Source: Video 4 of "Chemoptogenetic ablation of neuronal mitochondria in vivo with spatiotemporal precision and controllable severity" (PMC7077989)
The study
The authors built transgenic zebrafish (NeuMitoFAP, labelled MitoFAP in the frames) that carry the protein dL5, fused to the fluorescent reporter mCerulean3, in the mitochondria of neurons. When dL5 binds the added chemical MG2I and is lit with far-red light (peak 661 nm), it makes singlet oxygen, a short-lived reactive molecule. Neither the protein, the chemical nor the light is expected to do this alone.

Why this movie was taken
To look at blood circulation and the heart in living larvae 7 days post-fertilization, 48 h after the light exposure given at day 5. Phase contrast, greyscale, no fluorescent marker. Four labelled panels: top left, MitoFAP + MG2I + 60 J/cm2 light; top right, MitoFAP + light, no chemical; bottom left, MitoFAP + MG2I, no light; bottom right, no transgene + MG2I + light. The opening view is of the body, for circulation (rostral to the left, as in the companion Video 2); the closing view appears to be the heart. Frame interval and scale are not given.

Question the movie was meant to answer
What do blood flow and the heartbeat look like in each group two days after the light exposure, and do the groups differ?

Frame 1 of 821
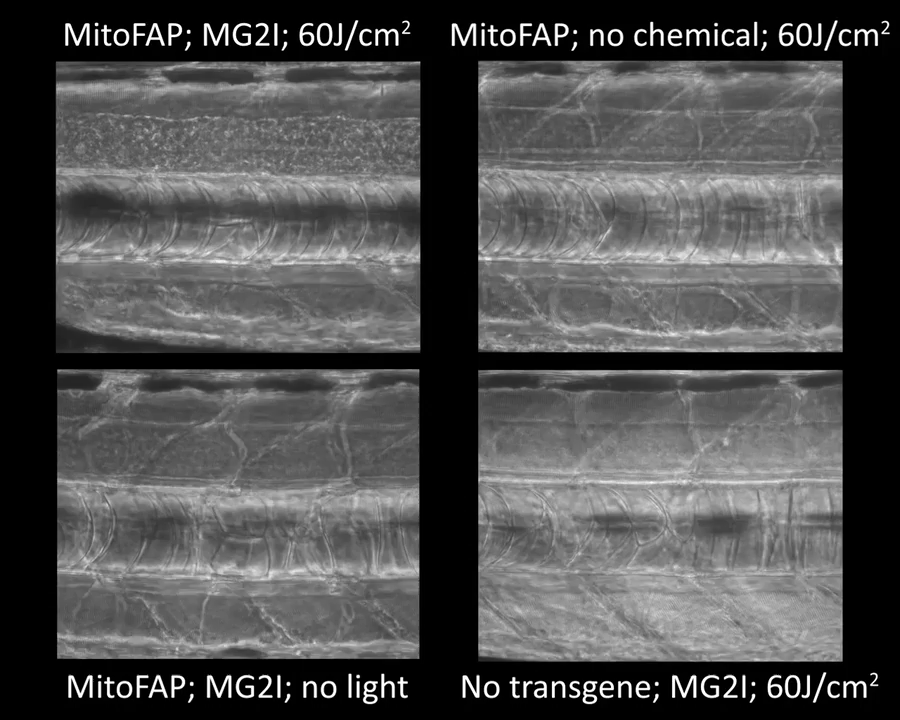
This is the trunk of four zebrafish larvae in side view. Each has a notochord, whose large fluid-filled cells meet at the curved walls crossing the central rod and keep the body stiff. The spinal cord lies directly dorsal to it, muscle segments flank both, and dark pigment cells line the back. Normally the heart drives red cells tailward through the dorsal aorta beneath the notochord, up and down thin intersegmental vessels, and back through the cardinal vein. Only neurons carry dL5, so singlet oxygen should damage neuronal mitochondria directly, while heart and vessels would suffer only secondarily. The movie therefore tests whether circulation survives a neuronal injury.

Two days after exposure, the spinal cord of the MitoFAP + MG2I + light larva is packed with coarse, refractile granules, whereas the same band is much smoother in all three controls. This restriction to the neural tissue fits dying or swollen cells and debris, probably from neuronal degeneration, though unlabelled contrast cannot identify the cells. Its notochord keeps its walls and outline, so the trunk has not broken down generally. Thin oblique and vertical lines, probably vessels and muscle-segment boundaries, are clearer in the controls, but focal depth could explain that. A single still cannot show whether blood is flowing.

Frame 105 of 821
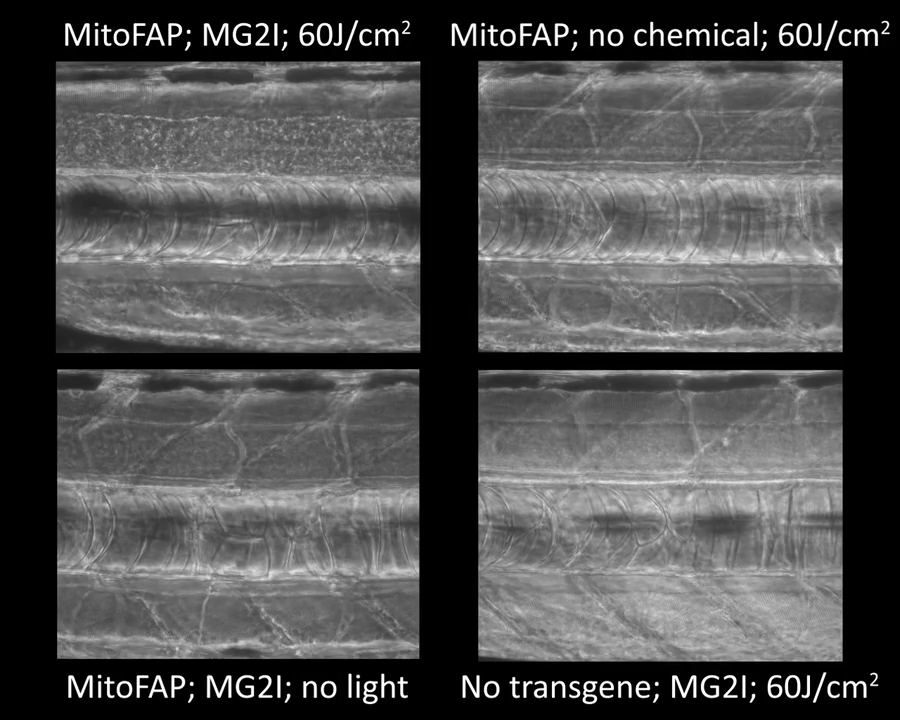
Blood is circulating in all four larvae, the MitoFAP + MG2I + light larva included. In each trunk the tissue stays still except along a vessel map: a strip just beneath the notochord (the dorsal aorta), a wider ventral strip (the cardinal vein), and winding intersegmental vessels that join both to a vessel along the back. Contents of these tubes are replaced at every moment, as passing red cells would do, while muscle and notochord barely vary. The straight oblique lines stay constant, as expected of the connective-tissue boundaries between muscle segments.

Flow runs tailward in the aorta and headward in the vein in every larva, the normal circuit. In the combined-treatment larva the intersegmental vessels are harder to see in any one frame because they are out of focus, yet their contents keep changing too. Its spinal cord granules hold their positions, so they are lodged in the tissue rather than carried in blood. A neuronal injury heavy enough to coarsen the whole cord has therefore left the heart pumping and these vessels open. No larva visibly changes posture, and no trunk tissue breaks down.

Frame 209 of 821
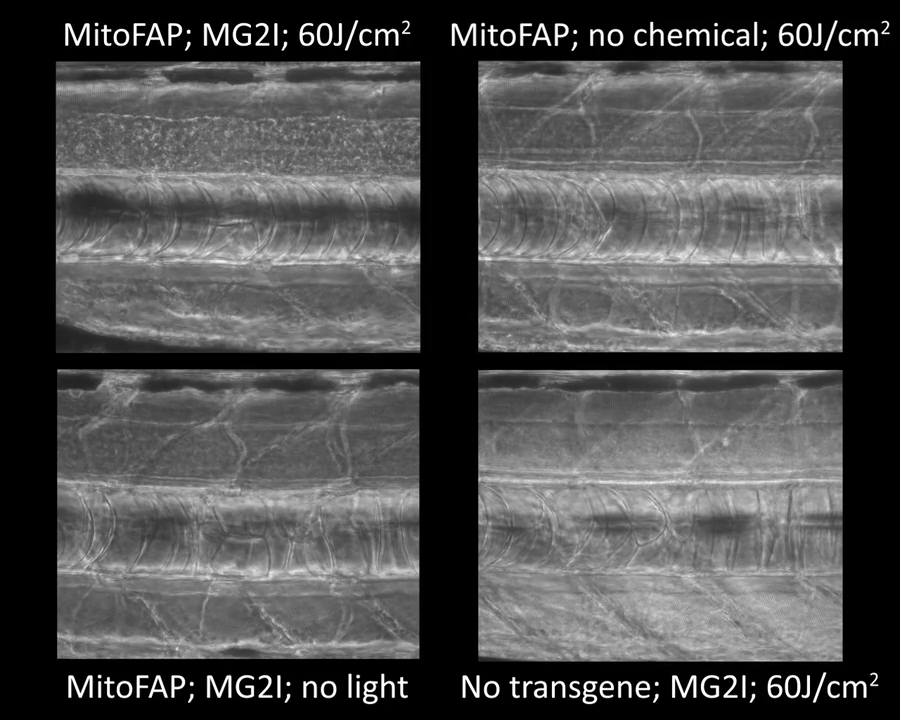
The trunks hold steady while blood keeps circulating in all four larvae. In the no-chemical larva red cells are sparse enough to follow: they climb one intersegmental vessel, probably pass headward along the vessel at the back, and descend the neighbouring one into the vein. This fits zebrafish trunks generally, where some intersegmental vessels become arteries and others veins (PMC6737902). In the MitoFAP + MG2I + light larva cells also descend intersegmental vessels toward the vein, and move along the vessel at the back, so its small vessels are perfused as well as the large ones.

Judged over the trunk view so far, vein cells move about 0.26 of a muscle segment per frame after combined treatment, against about 0.45, 0.21 and 0.18 in the no-chemical, no-light and no-transgene larvae. The treated larva thus lies inside the control range, and the controls differ more among themselves.

The spinal cord granules stay fixed and neither spread nor clear over this short stretch. Neuronal injury need not stop flow: in zebrafish generally, the heart's own pacemaker cells set the beat and nerves only adjust it.

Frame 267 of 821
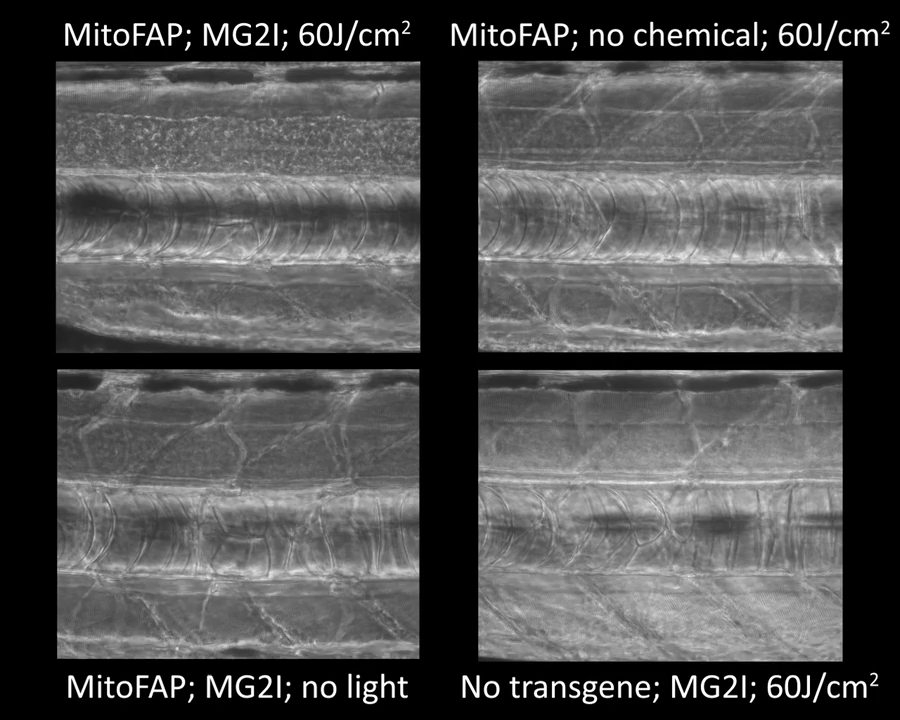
The blood flow is pulsatile in all four larvae, so their hearts are driving it. In the dorsal aorta just beneath the notochord, the change in contents rises and falls at regular spacing, about every 12.0 frames in the MitoFAP + MG2I + light larva over the trunk view so far, against 12.2, 12.9 and 11.0 in the no-chemical, no-light and no-transgene larvae. Muscle and spinal cord lack this rhythm, so it comes from the blood. The vein pulses much less, as expected once the pressure wave has been damped by the small vessels.

The treated larva's pulse therefore falls within the spread of its controls, which suits a heart whose own pacemaker cells set the beat. Passing red cells also keep altering the intersegmental vessels; the middle one in the no-chemical larva goes from a clear line to a patchier one as cells and plasma gaps pass.

The cord granules in the treated larva still hold their places, and no trunk changes shape. The groups thus differ clearly only in their neural tissue.

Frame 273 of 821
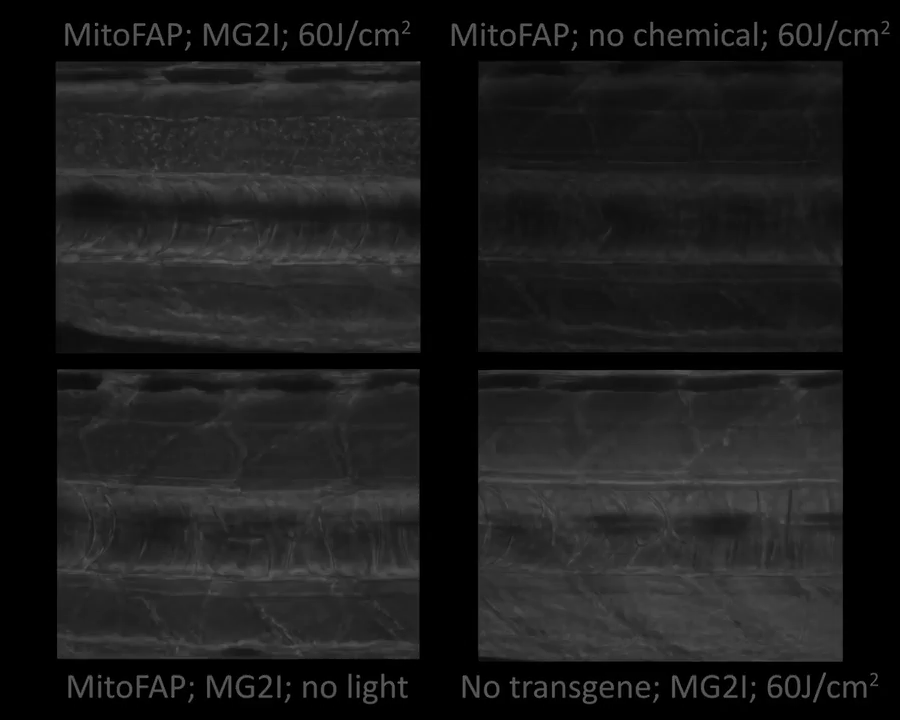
The larvae show no biological change here: the trunk sequence is fading out, and the printed labels dim along with the tissue, so the loss of brightness and fine texture is neither clearing of the granules nor emptying of vessels. Through the fade, the spinal cord of the MitoFAP + MG2I + light larva still looks granular in the same places, the notochord walls hold their positions, and the control intersegmental vessels keep their courses.

The trunk view therefore closes with one firm difference, damage confined to the neural tissue when protein, chemical and light are combined, which is what singlet oxygen made in neuronal mitochondria should cause. Blood was circulating in all four larvae until the fade, with a regular aortic pulse, so the injury did not stop the heart. A view of the heart itself would show more directly whether its pacemaker and muscle, which should not carry dL5, contract normally.

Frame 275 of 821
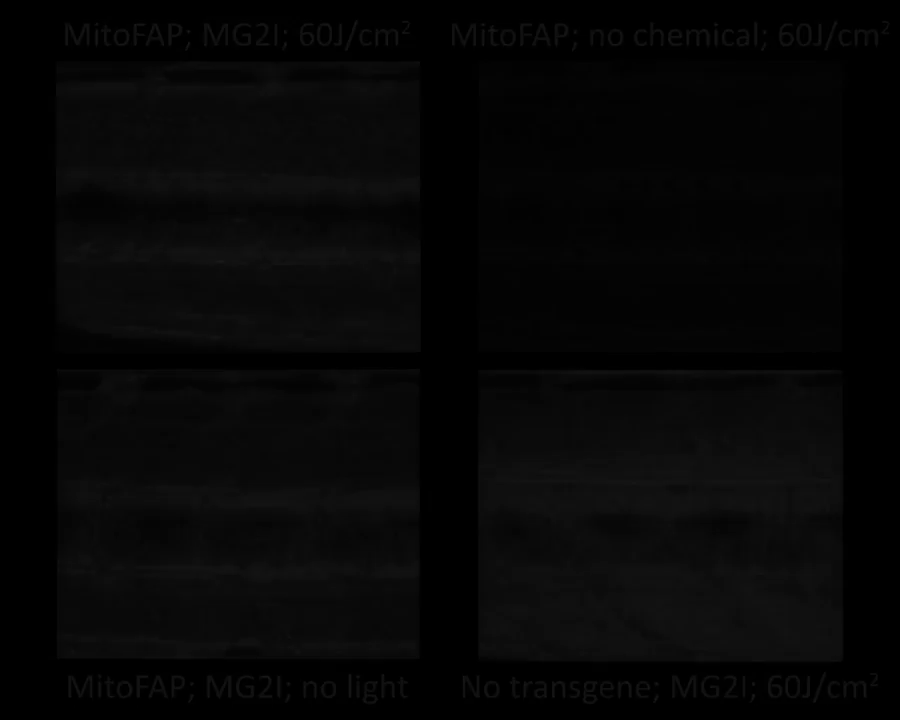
The larvae show no biological change over these two frames. The trunk sequence has faded almost to black, and the fine detail goes in every larva at once, controls included. The apparent smoothing of the spinal cord in the MitoFAP + MG2I + light larva is therefore not clearance of its granules, and the loss of the intersegmental vessels is not blood draining away. Dead neurons are normally cleared by phagocytes such as microglia over minutes to hours per cell, so a whole cord could not empty this fast.

Only the large structures can still be made out: the notochord in its usual place, and the dorsal pigment cells in the larvae bright enough to show them. No trunk has bent or twitched. The earlier reading stands, with damage confined to the neural tissue of the combined-treatment larva and blood circulating in all four.

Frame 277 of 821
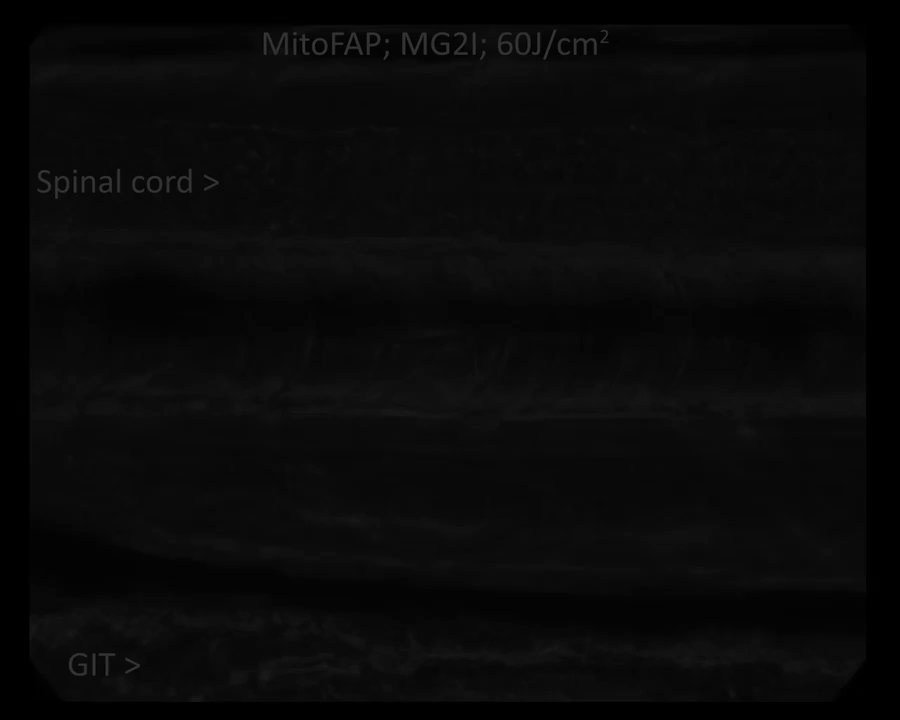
The view now moves in on the MitoFAP + MG2I + light larva alone: the same trunk enlarged and extended ventrally, so the changed picture is not a change in the animal. It replays the recording already shown in the opening view, since the same red cells follow one another through the same vessels, so it adds detail rather than a second, independent test. The printed label confirms the granular band as spinal cord. Coarse refractile granules crowd it while the notochord below keeps its curved walls, supporting damage concentrated in neural tissue.

The gut (GIT) now appears along the belly, its lining showing an irregular, folded outline. It offers a second test of function: in zebrafish larvae the enteric nervous system controls gut movement, and contractions running both ways along the intestine are regular by 4 days (PMC7859111). If those neurons also carry dL5, gut movement might weaken or lose its rhythm, but that is a guess. The aorta and cardinal vein, already seen carrying blood, run between notochord and gut. These first dim moments are too brief to judge gut movement.

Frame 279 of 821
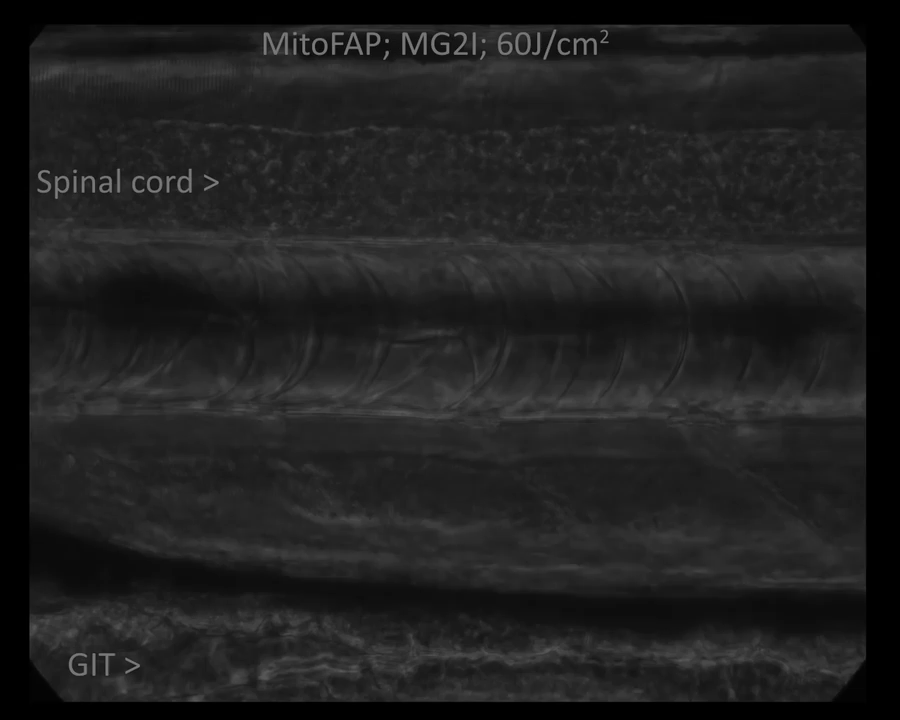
The larva shows no biological change here; the view is still brightening, so the detail that emerges was already present. What it adds is how selective the injury looks. In this MitoFAP + MG2I + light larva, coarse granules fill the spinal cord through its full depth and along its visible length, as expected if neurons throughout the cord were injured rather than one small group.

Just beneath it, the notochord cells keep smoothly curved walls, so they probably still hold the fluid pressure that stiffens the trunk. A thin oblique line below the notochord is probably a connective-tissue boundary between muscle segments. Fine, regular cross-banding in the dorsal muscle could be sarcomeres, which would mean intact contractile fibres, though image compression can produce similar stripes.

The smooth strip directly under the notochord is the dorsal aorta. Single red cells cannot be picked out in it during the fade, which says nothing about flow: aortic cells were seen moving tailward before this view, and move too fast to be followed one by one. The gut lining keeps its folds, with no contraction visible.

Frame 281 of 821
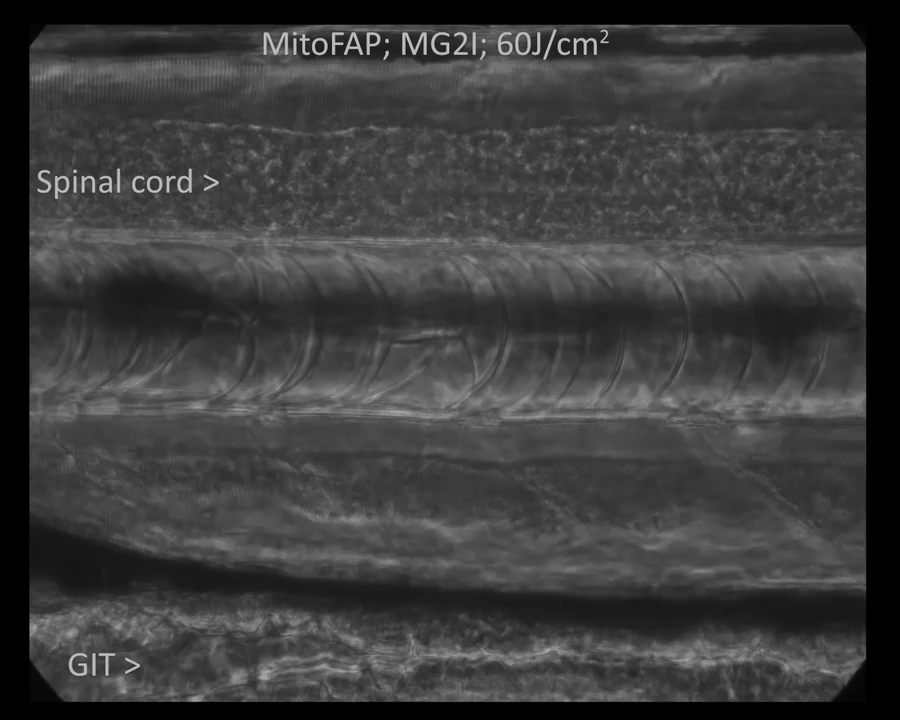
The larva again shows no biological change; the view is still brightening, and structures already present are becoming clearer. The fine cross-banding in the dorsal muscle stays in the same place and sharpens, which makes sarcomeres more likely than a compression pattern. If so, the muscle fibres kept their contractile order beside a spinal cord still packed with granules, as expected if they carry no dL5. Order alone does not show that they can contract, or that motor neurons still drive them.

Below the notochord, the oblique line now runs clearly from the notochord's lower edge toward the belly, in keeping with a boundary between ventral muscle segments. It crosses the dorsal aorta, so muscle lies over part of that vessel and blurs its red cells, which is probably why the flow is hard to see in a still. The gut folds hold their positions, but this interval is too brief to rule out a slow contraction.

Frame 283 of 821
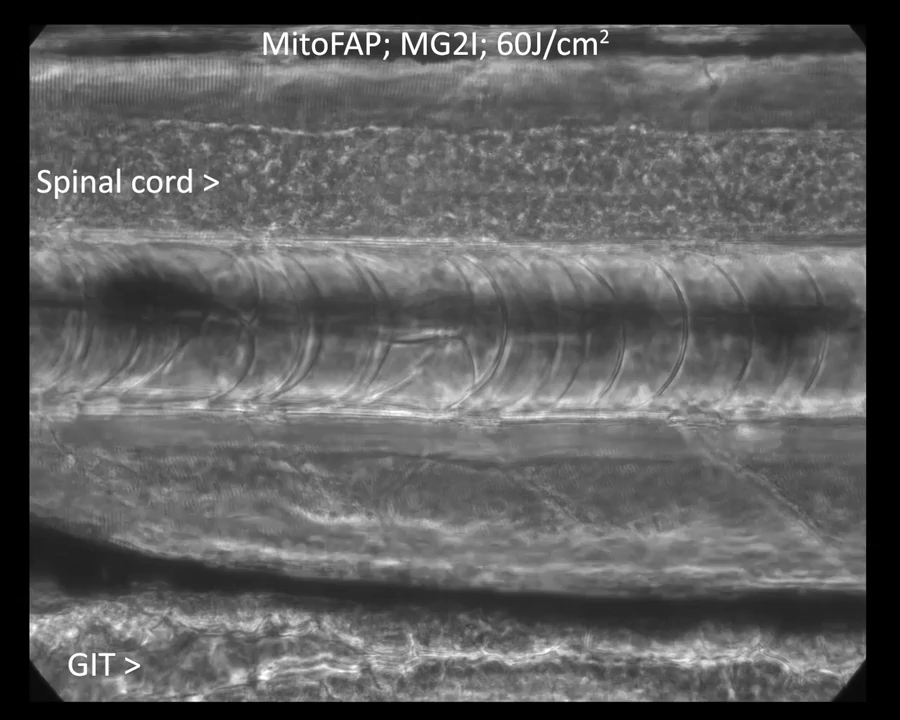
Blood is moving through the trunk of this MitoFAP + MG2I + light larva as the view reaches full brightness. In the deep ventral tissue just above the gut, fine lengthwise streaks lengthen, break and change pattern, while the oblique muscle-segment boundary and notochord walls beside them stay put. Red cells replacing one another in the cardinal vein would do this, and the same vein carried cells headward in the wider trunk view. These two frames alone give no direction or speed, and the brightening adds to the change, so they support that reading rather than prove it again.

The aorta lies higher, directly under the notochord, and looks fainter because its cells are less sharply focused. Faint cross-banding in the ventral muscle suggests that fibres overlie part of both vessels.

The spinal cord granules hold their places. The heart is thus still pumping despite widespread neural injury, as expected of a beat set by its own pacemaker cells. The gut folds show no clear contraction.

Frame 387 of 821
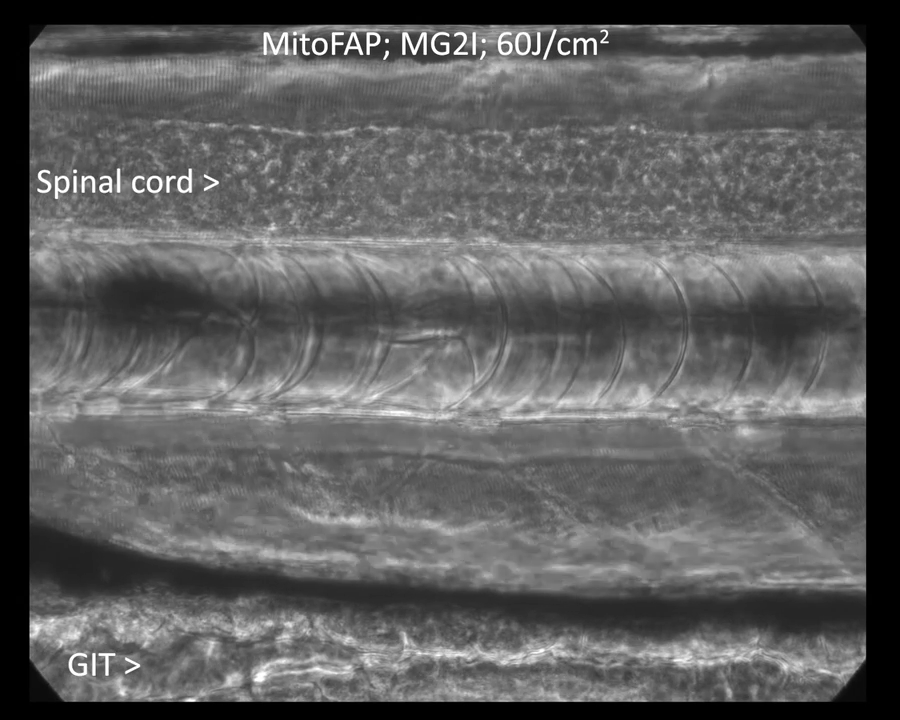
Blood is flowing through the trunk of this MitoFAP + MG2I + light larva, tailward in the dorsal aorta directly beneath the notochord and headward in the cardinal vein just above the gut. In the vein, pale and dark lengthwise patches form a new arrangement at each moment, while the oblique muscle-segment boundary, notochord walls and muscle banding stay put. The aorta pulses with the heartbeat and its cells move about twice as far per frame. Small vessels are perfused too: winding intersegmental vessels, some descending to the vein, change their contents along their whole length.

This enlarged view repeats the footage of the opening trunk view, so it sharpens that evidence rather than doubling it. Sustained flow shows a pumping heart, although the spinal cord stays packed with fixed granules.

The gut is slowly moving. Its lining slides a short way toward the head, about 2% of a muscle segment along most of its length, and its folds toward the head change shape, while the muscle above does not move. That excludes drift and makes smooth-muscle activity likely, though no contraction wave travels along it.

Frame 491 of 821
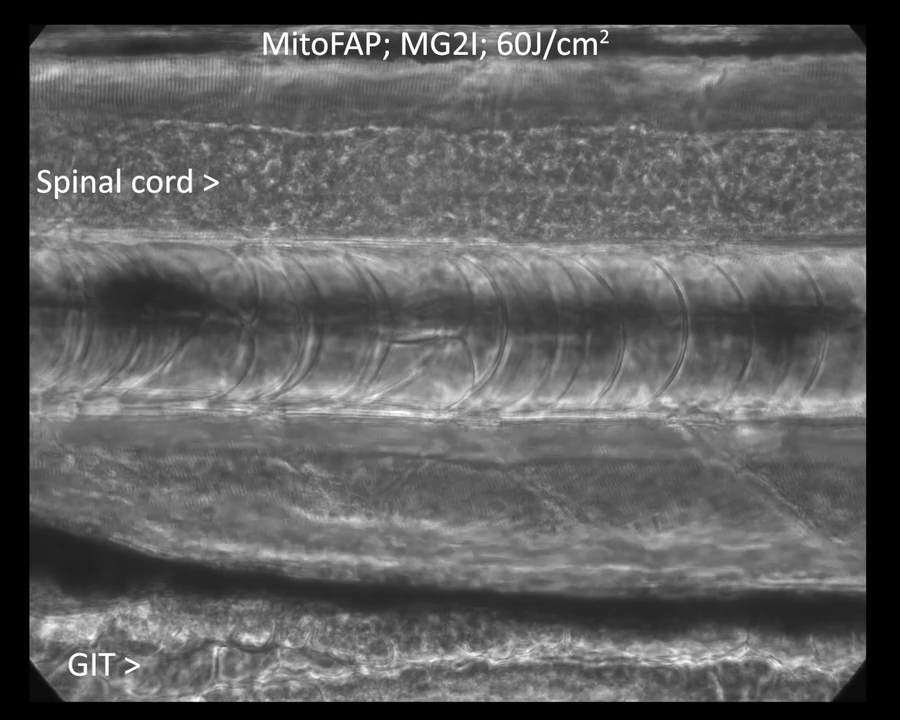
The gut of this MitoFAP + MG2I + light larva is moving, slowly and continuously. Its middle and tailward lining slides toward the head by about 4 to 6% of a muscle segment, while its headward end stops sliding that way and turns tailward and slightly toward the belly. The two ends thus draw together, and the lining between them refolds step by step: the bright double loop toward the head thins and merges, and new upright creases form. The spinal cord, notochord walls and muscle-segment boundary stay put, so this is neither drift nor a body twitch. A slow contraction of gut smooth muscle would shorten and fold the lining in this way, though a contraction just out of view could also pull on it.

No wave travels along the gut, so whether enteric neurons still coordinate the movement is open; it could be a standing contraction, one of the movements known in larval zebrafish (PMC7859111).

Blood keeps flowing above the gut and beneath the notochord. The cord granules stay fixed, so circulation and gut motility both persist beside the injured neural tissue.

